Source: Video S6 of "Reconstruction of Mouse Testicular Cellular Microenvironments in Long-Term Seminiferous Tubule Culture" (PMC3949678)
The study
The authors cut mouse seminiferous tubules into segments about 1 mm long, let them attach to culture plates, and follow for weeks the mixed culture formed by the cells that migrate out and proliferate. No cell type is purified.

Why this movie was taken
It is the vehicle control (PBS only) for a companion movie in which a co-culture receives 100 nmol/l angiotensin II, a known inducer of peritubular myoid cell contraction. It is a single phase-contrast view (10X objective, 37°C), with no fluorescent marker, so individual cell types are not labelled. The caption gives one frame per 5 s, 3 min in total (the methods say one per 10 s). Mouse strain and culture age are not stated for this movie. The file appears to be a recording of a screen, so changes in brightness, screen patterns or shifts of the whole picture may be artefacts. The words "vehicle (3 min)" were added by the authors. Scale bar 0.2 mm.

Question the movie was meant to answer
Do the cells of the co-culture move or change shape in the minutes after vehicle is added, and if so, where and how much?

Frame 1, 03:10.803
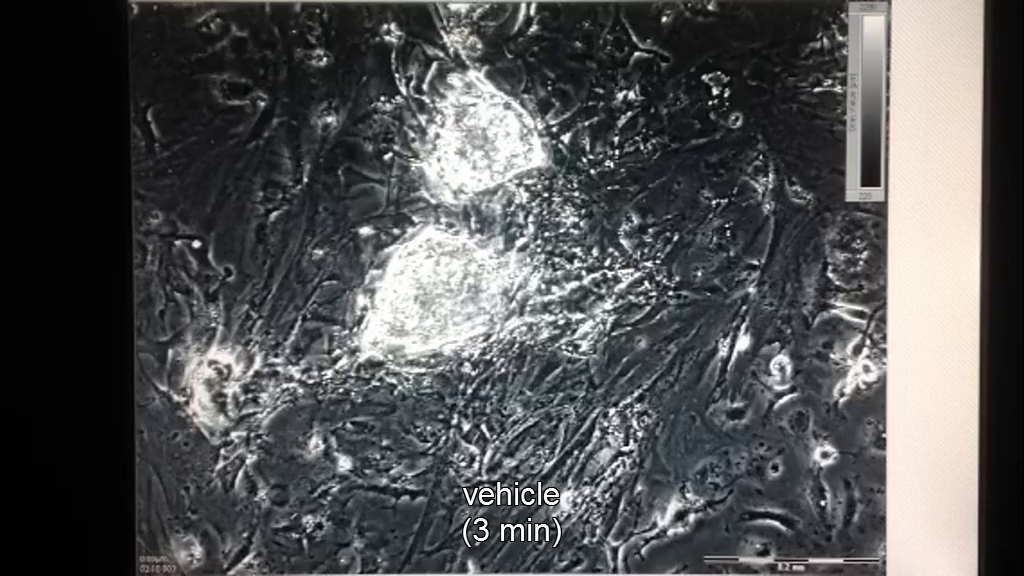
This culture is a reassembled piece of testis. In the intact tubule, Sertoli cells and germ cells sit inside a basement membrane wrapped by flattened, smooth-muscle-like peritubular myoid cells. From other work, myoid cells contract when calcium activates their actomyosin, and in mice these contractions drive sperm and fluid along the tubule (PMC7840184). Here the cells have left their tubule segments and spread over the dish. The companion movie tests whether angiotensin II can still make them contract; this one tests what they do over minutes with PBS alone, including any spontaneous movement or reaction to fluid addition.

At this moment the cells are well attached and organised. Two dense, phase-bright masses, one about 0.15 mm across and the other about 0.23 by 0.16 mm, are too thick to resolve into single cells; they are probably clustered tubular cells or tubule remnants. Long, thin cells run in parallel bundles around and between them, the shape and alignment expected of myoid cells, though fibroblasts would look alike without a marker. Broad, flat cells, possibly Sertoli cells, lie at the periphery with a few rounded, refractile cells that could be germ, dividing or dying cells. The bundles converging near the masses could transmit tension to them, but a single frame cannot show whether anything is pulling.

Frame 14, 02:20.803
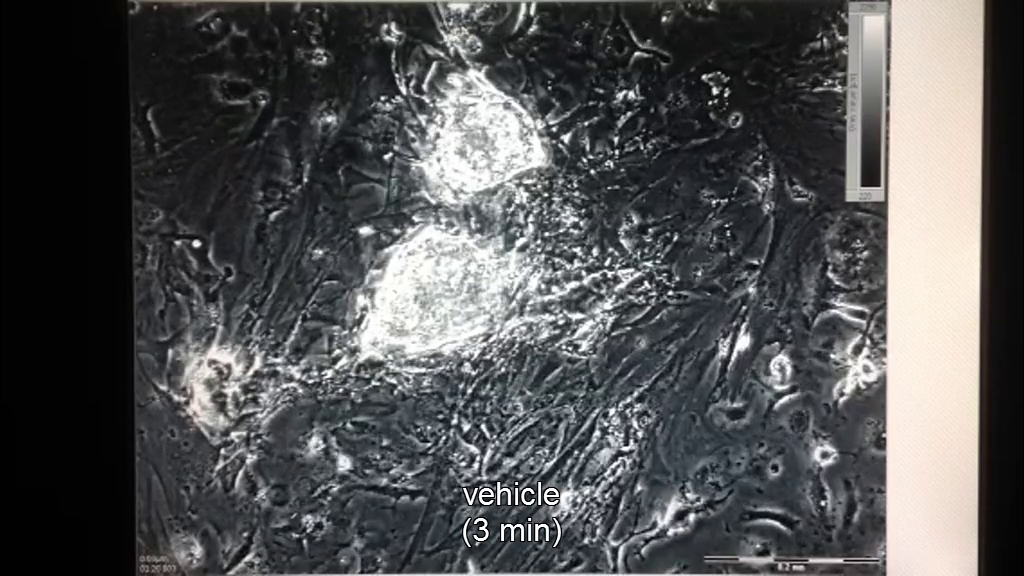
The network holds its shape over 10 s: no coordinated contraction is visible. Both dense masses keep their outlines and the gap between them, and the elongated, myoid-like cells beside them neither shorten, buckle nor pull away from their neighbours.

Single cells are less still. A small, irregular granular cell beside the large granular cell at the periphery starts to draw in its trailing tip, a bright inclusion at the end of a dark oval cell shifts by a few micrometres, and dark granules in the thin, flat cells change their arrangement. These are probably local membrane activity and vesicle movement inside living cells, since the neighbouring cells do not move with them.

This fits a network whose resting tension is balanced by its adhesions to the dish and to other cells, while individual cells go on remodelling. Resting actomyosin tension is probably present, but stillness cannot reveal its level, and isometric tension or calcium changes would go unseen. Ten seconds is too short to exclude slower contraction or crawling, or to show that vehicle has no effect.

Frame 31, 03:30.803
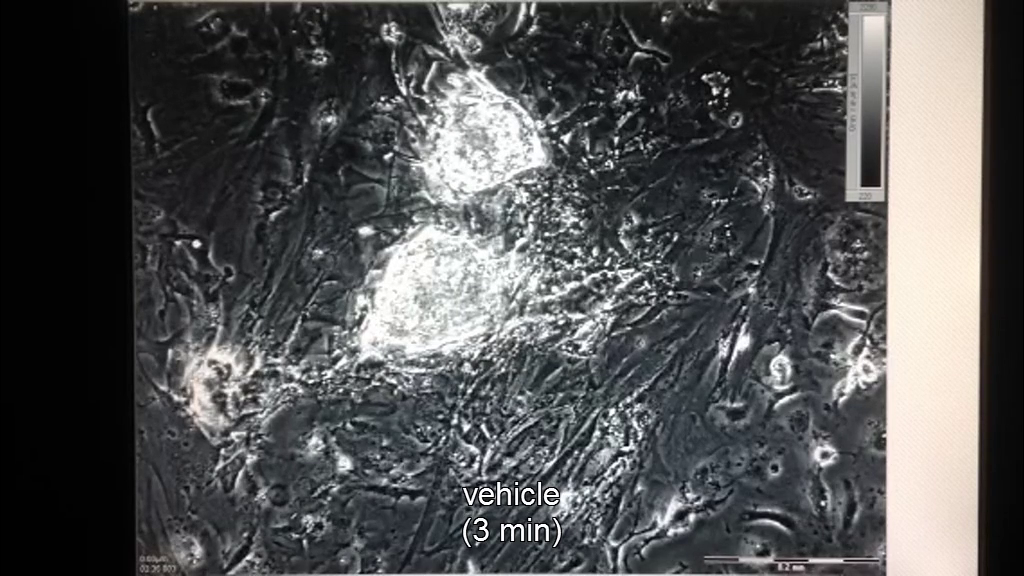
The myoid-like network stays mechanically quiet for about another 15 s, bringing the observed time to 25 s. The elongated cells running from the lower dense mass toward the outer flat cells keep their length, curvature and contacts, and neither mass is drawn inward or toward the other.

A few small cells do reshape. The irregular granular cell at the periphery pulls its body away from its tapered tip and becomes more compact, and a small phase-bright body among the bundles below the lower mass unfolds from a hook into a longer arch. Their neighbours stay in place, so these are probably cortical or protrusive changes confined to weakly attached cells, with no pull passing through the network.

A shortening bundle should drag its attached neighbours, so unchanged contacts argue against a net pull there. Tension and adhesion probably remain balanced, although force without shortening would be invisible here. In other work, smooth-muscle-type contraction can develop over seconds to minutes, so a slower response is still possible. When PBS was added relative to this clock is not shown, so an earlier transient cannot be excluded.

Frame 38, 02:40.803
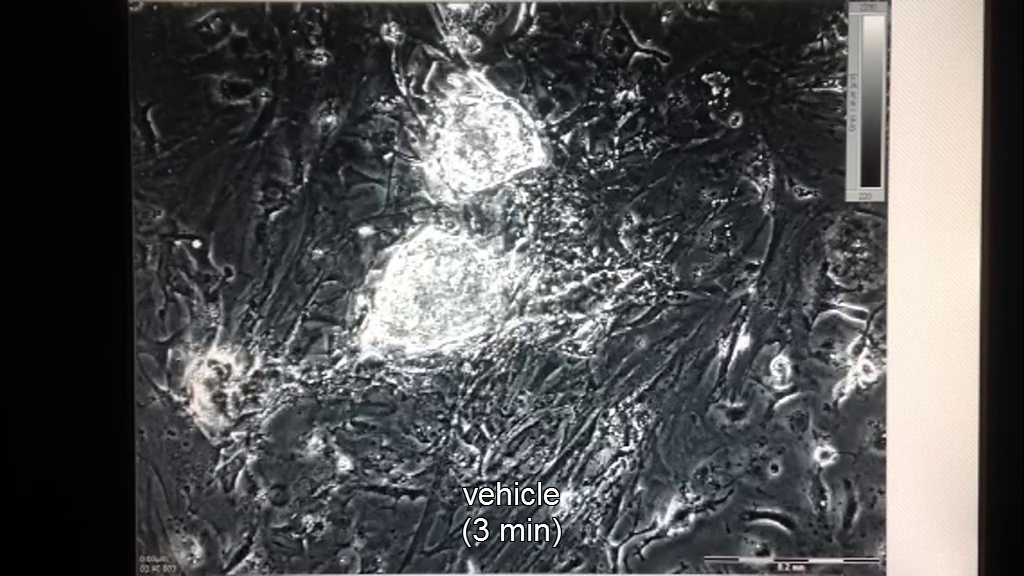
The network remains mechanically quiet over about another 5 s, with no sustained shortening, retraction or migration of the long cells visible. Beside the lower dense mass, the elongated, myoid-like cells keep their spacing and their contacts with the flat outer cells. The long curved cell border farther out neither straightens nor bends more, as it might if a contracting neighbour pulled on it. The curled refractile cell nearby has barely changed.

About 30 s without a network movement weakens the case for frequent spontaneous contractions or a brisk, ongoing response to PBS. Myosin activity is probably too low, or too well resisted by adhesions, to shorten the long cells visibly. The dark granules in the thin, flat cells have meanwhile shifted since the start, so transport inside cells goes on. Small calcium changes or slower responses remain possible.

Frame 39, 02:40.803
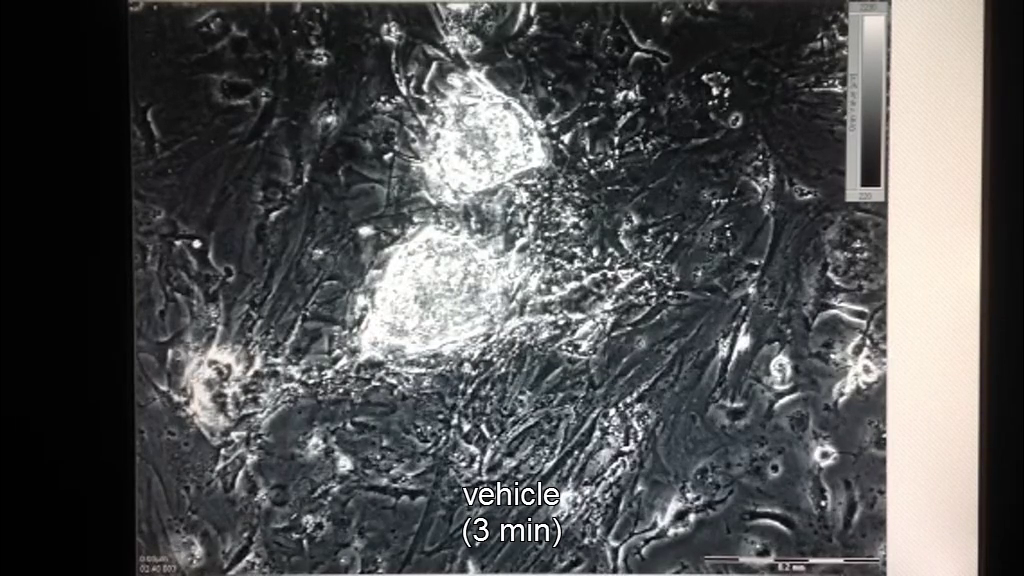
The culture shows no contraction here, and this frame adds little or no biological time because the clock still reads 02:40.803. It is probably the same microscope exposure recorded twice, though a misread digit is possible. Both dense masses keep their outlines and the narrow bridge of cells between them. The myoid-like bundles skirting the lower mass keep their length and alignment.

Slight changes in texture within the masses and in the cell bridge are therefore best read as recording noise rather than cell activity. They also show how small a real movement could be missed: a slight twitch inside the thick, saturated masses would be hidden, whereas shortening of a whole bundle that displaced its neighbours should stand out. The stillness seen so far thus remains about 30 s, and it argues against large, rapid contractions in PBS but says nothing more about slower ones.

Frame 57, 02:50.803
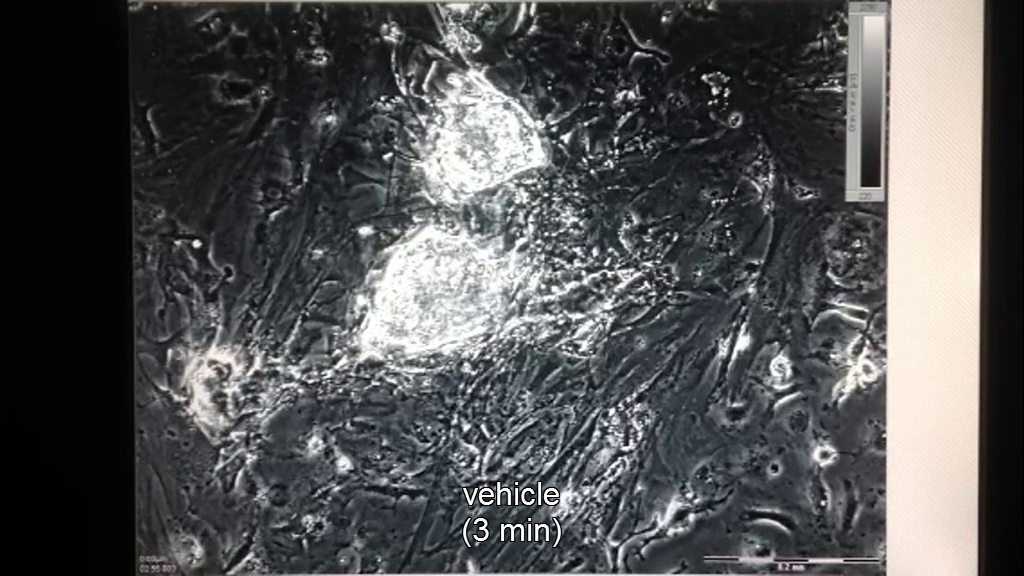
The myoid-like network stays mechanically quiet for about another 15 s, or 45 s in all. The elongated cells fanning out from the lower dense mass keep their length and attachments, and the flat and rounded cells at their far ends are neither dragged inward nor released. The curled refractile cell keeps its position, but the hook inside it is winding into a tighter coil, and dark granules in the flat cells continue to regroup. Both changes stay within single cells.

In mouse tubules, other work shows spontaneous contractions that come in active periods, with gaps of about 40 s between contractions, separated by quiet spells of several minutes (PMC7840184). Myoid cells can therefore contract without added hormone, and 45 s of quiet is not unusual for them. Without added angiotensin II, calcium-driven myosin activation is probably too weak to shorten these cells against their adhesions to the stiff dish. Alternatively, they could be contracting too rarely to be caught, or could have lost some contractility in culture. This control cannot tell these apart.

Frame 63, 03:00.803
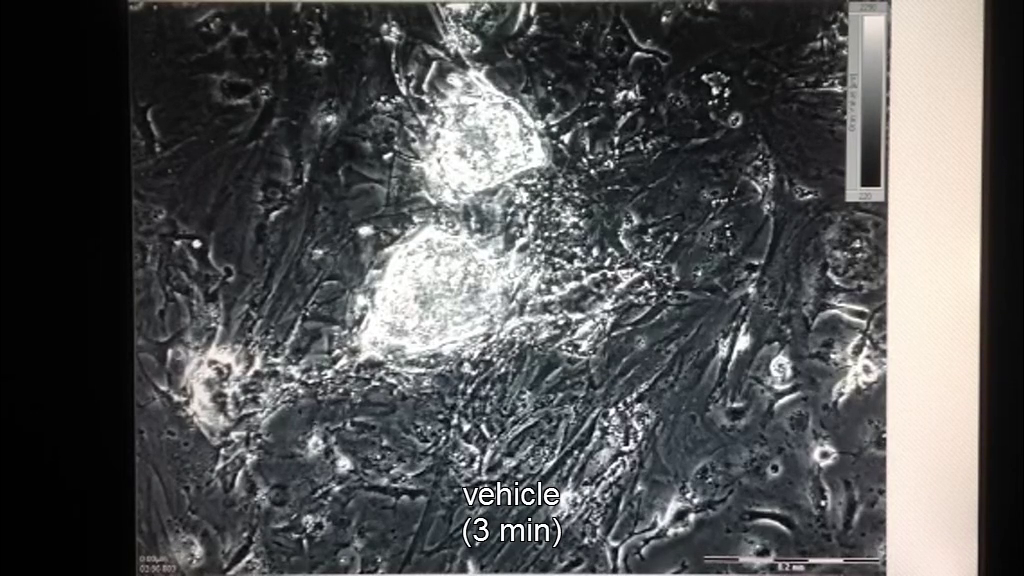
The myoid-like network stays quiet over about another 5 s, with no contraction, retraction or crawling of the long cells visible. The cells reaching the flat outer cells keep their length and attachments. The slender, phase-bright cell at their far end holds shape and position, so no pull is evident even far from the dense masses, where thin, well-resolved cells should reveal it best. The curled refractile cell beyond it stays put.

About 50 s of observation now makes frequent, large spontaneous shortening unlikely in these bundles. Resting actomyosin tension is probably still matched by adhesions, so the cells keep their shape. Slow contraction building over minutes, or infrequent contractions, remain possible, and stillness here says nothing about whether these cells could respond to angiotensin II.

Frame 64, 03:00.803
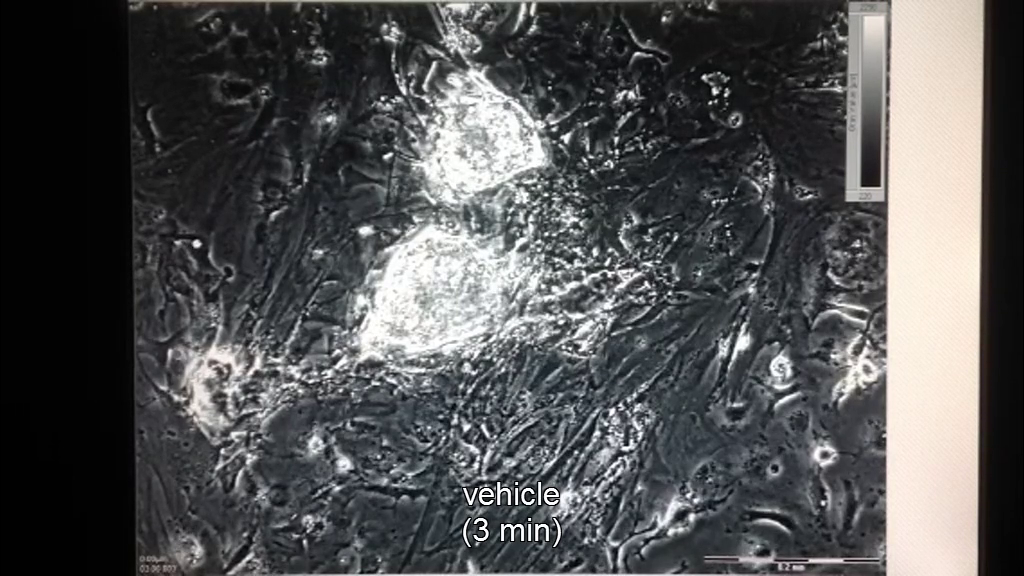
The culture shows no visible movement here, and because the clock still reads 03:00.803 this is probably the same exposure recorded again, so the observed stillness remains about 50 s. The spindle-shaped, myoid-like cells leaving the lower dense mass keep their length and spacing, and their tapered tips still meet the same outer cells. The granular cell cluster lying among the parallel bundles is neither squeezed nor displaced, as it probably would be if those bundles shortened around it.

Slight differences in fine texture are no larger than the recording flicker seen earlier, so they are not evidence of granule movement or membrane ruffling. Resting tension balanced by adhesion still fits, but this frame does not strengthen that explanation or bear on slower contraction.

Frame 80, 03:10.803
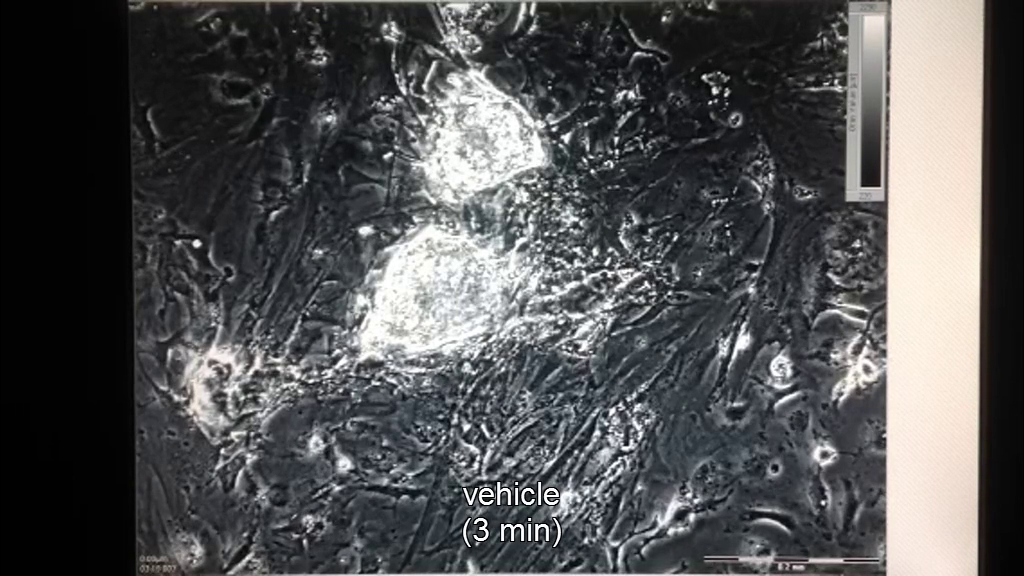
The network stays mechanically quiet for about another 15 s, bringing the observed time to 65 s. The strand of granular cells joining the lower dense mass to the smaller, looser cluster beside it keeps its length and course, and the cluster is not drawn toward the mass. The slim, myoid-like cells between them stay straight and attached.

One small exception is appearing beside the two rounded, refractile cells below that strand: the beaded process that runs beneath them has crept 1–2 µm since the start. This is near the limit of what can be seen, and could be an early local pull or a slow protrusion.

Cells suspended between two thick aggregates should be well placed to reveal a pull, so their fixed spacing adds to the evidence against sustained shortening there. Cortical and stress-fibre tension is probably still held by adhesions to the dish. With one image every 5 s, a twitch that relaxed between exposures could be missed, but contractions lasting tens of seconds, as seen in other work, should have shown.

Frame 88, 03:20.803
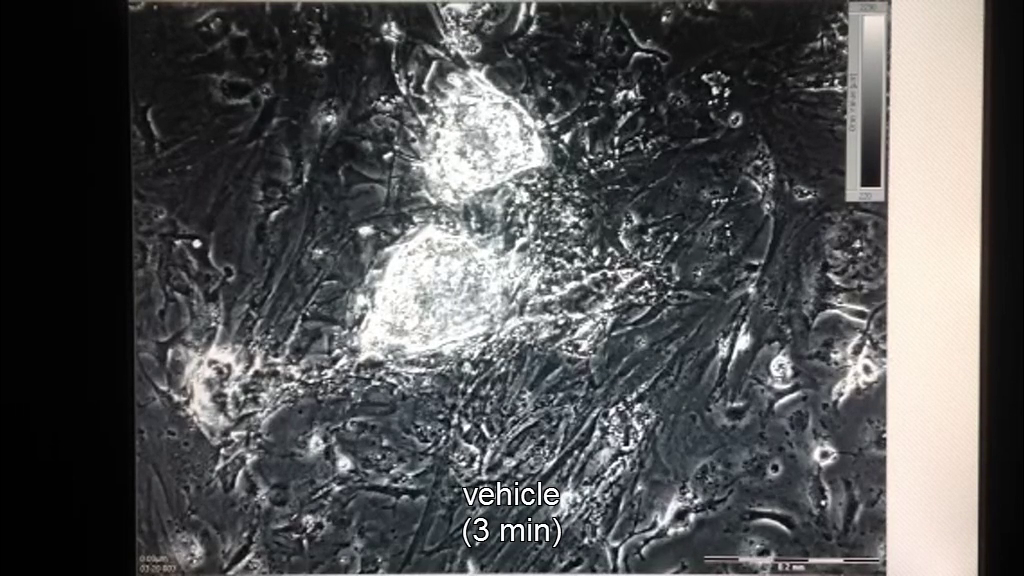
The long cells stay mechanically quiet for about another 5 s, or 70 s in all. The myoid-like cells fanning out from the lower dense mass keep their length, and the paired phase-bright cells near their outer ends neither separate nor round up. The branched refractile cell farther out keeps its processes extended, with no retraction that would suggest a stress response to PBS. Only a granular, phase-bright clump at the tip of the upper mass starts to change form, while the mass edge under it stays put.

Judged against the scale bar, a myoid-like cell about 100 µm long that shortened by a tenth would move its ends by several micrometres in total, enough to see here, so sustained shortening of that size is unlikely in the clearly resolved bundles. Crawling is a different matter: fibroblast-like cells in other work often move about a micrometre per minute or less, so they could be migrating normally and still look fixed. The steadiness of the network therefore bears on contraction and says little about migration.

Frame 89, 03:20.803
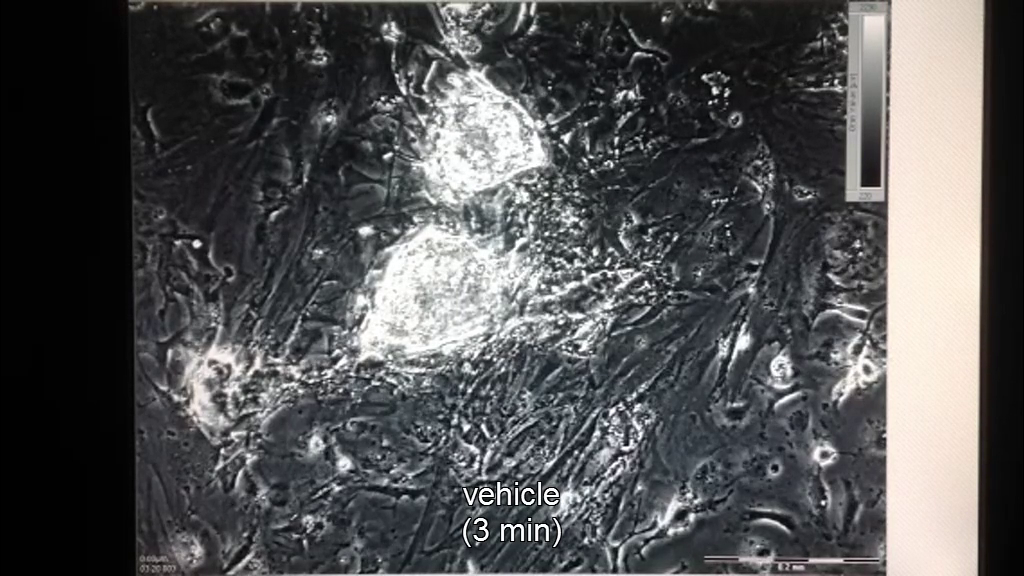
The culture shows no contraction or retraction here, and because the clock still reads 03:20.803 this is probably the same exposure recorded again, so the observed stillness stays at about 70 s. The slim, myoid-like cells packed along the underside of the lower dense mass keep their angle and spacing. The mass itself keeps its edge where they meet it, and the granular cells spreading from its side are not drawn in.

Faint differences in grain inside the mass match the recording flicker seen between earlier repeated exposures, so they are not evidence of cells stirring within it. Low myosin activity, or tension held by adhesions, still fits, but this frame supports neither over the other. It also adds nothing about slower contraction, which would need later clock times to show.

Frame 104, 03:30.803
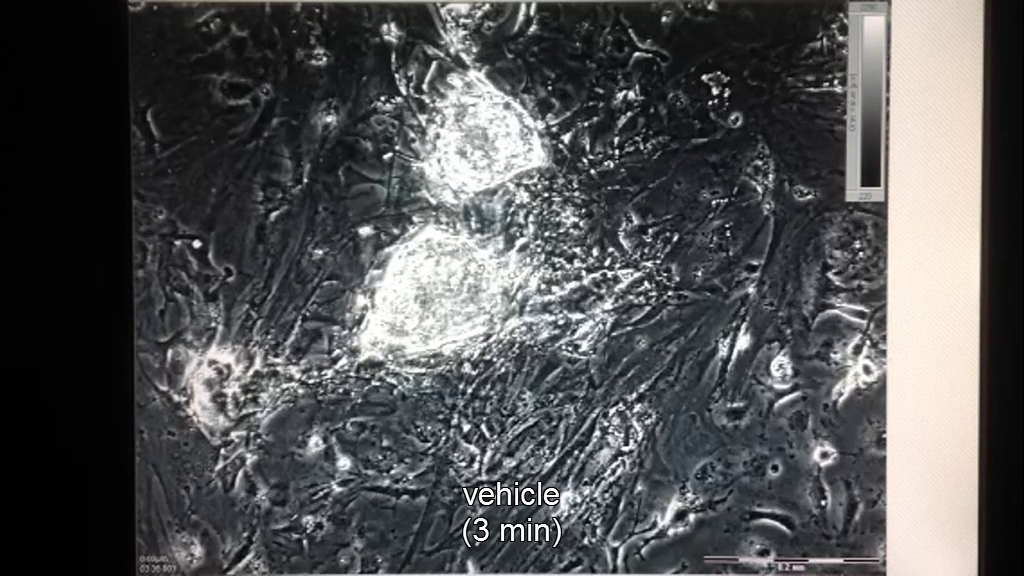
One small part of the culture now moves. Beside the two rounded, refractile cells below the connecting strand, a slim strand of cells shifts toward its far end within about 15 s. The beaded process at its near end, previously a single rod, opens into a fan of fine folds converging on one bright point. The teardrop-shaped rounded cell just above pulls back from this point, rounds up and straightens its tail.

Folds that radiate from a point are what a thin cell sheet makes when it is pulled there, so the strand is probably contracting locally or its near end has lost some adhesion. The beaded process has moved about 3 µm since the start, roughly half of it since 03:15, which is slow for a twitch. A spreading protrusion could also make such streaks, but the strand itself is shifting with them.

Elsewhere the network stays quiet at about 85 s: the bundles, both masses and the looser cluster keep their lengths and outlines. From other work, angiotensin II raises calcium through AT1 receptors and so activates myosin; PBS supplies no such agonist. The local pull is therefore probably spontaneous, and neither calcium nor the cell's identity is measured.

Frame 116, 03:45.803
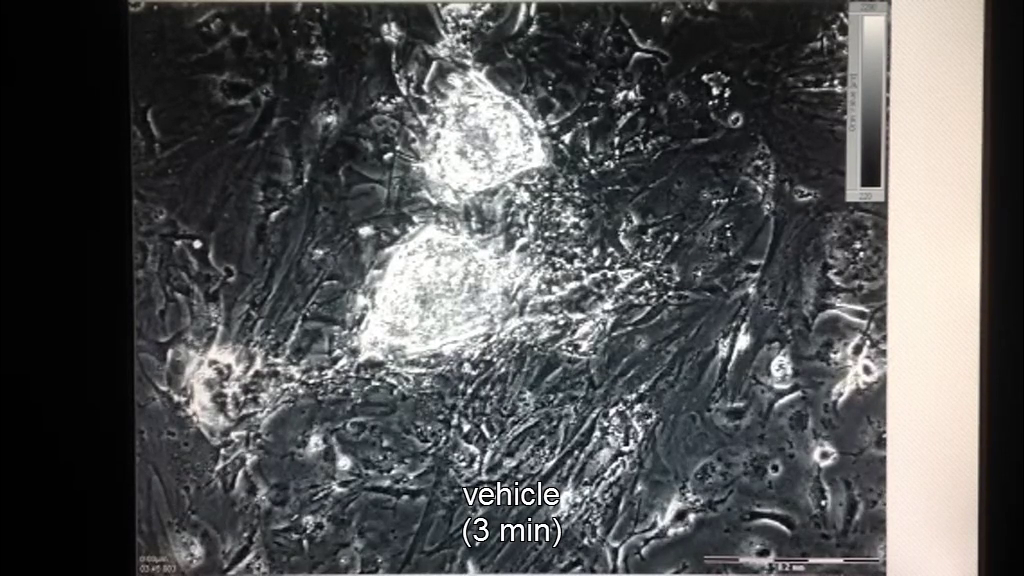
The local pull beside the rounded cells continues over about 10 s more, bringing the observed time to 95 s, while the rest of the network holds. The fan of folds keeps its focus on the same bright point and lengthens slightly, and the slim strand goes on shifting toward its far end. The granular clump at the tip of the upper mass also flattens and spreads sideways by several micrometres, as a loosely attached cell or cell fragment might.

The upper dense mass itself keeps its pointed side corner and the nearly straight edge facing the lower mass. The bridge of cells between the masses neither narrows nor shortens, and changes in grain inside them are no larger than the recording flicker.

The angular outline suggests that the upper mass is held taut between anchor points, probably by elongated cells at its margin, since a free aggregate tends to round up. Extra myosin activity should compact the mass or draw in its corner, while failing adhesion should let the corner recoil; neither is visible. Resting tension balanced by anchorage therefore still fits for the masses, though force is not measured.

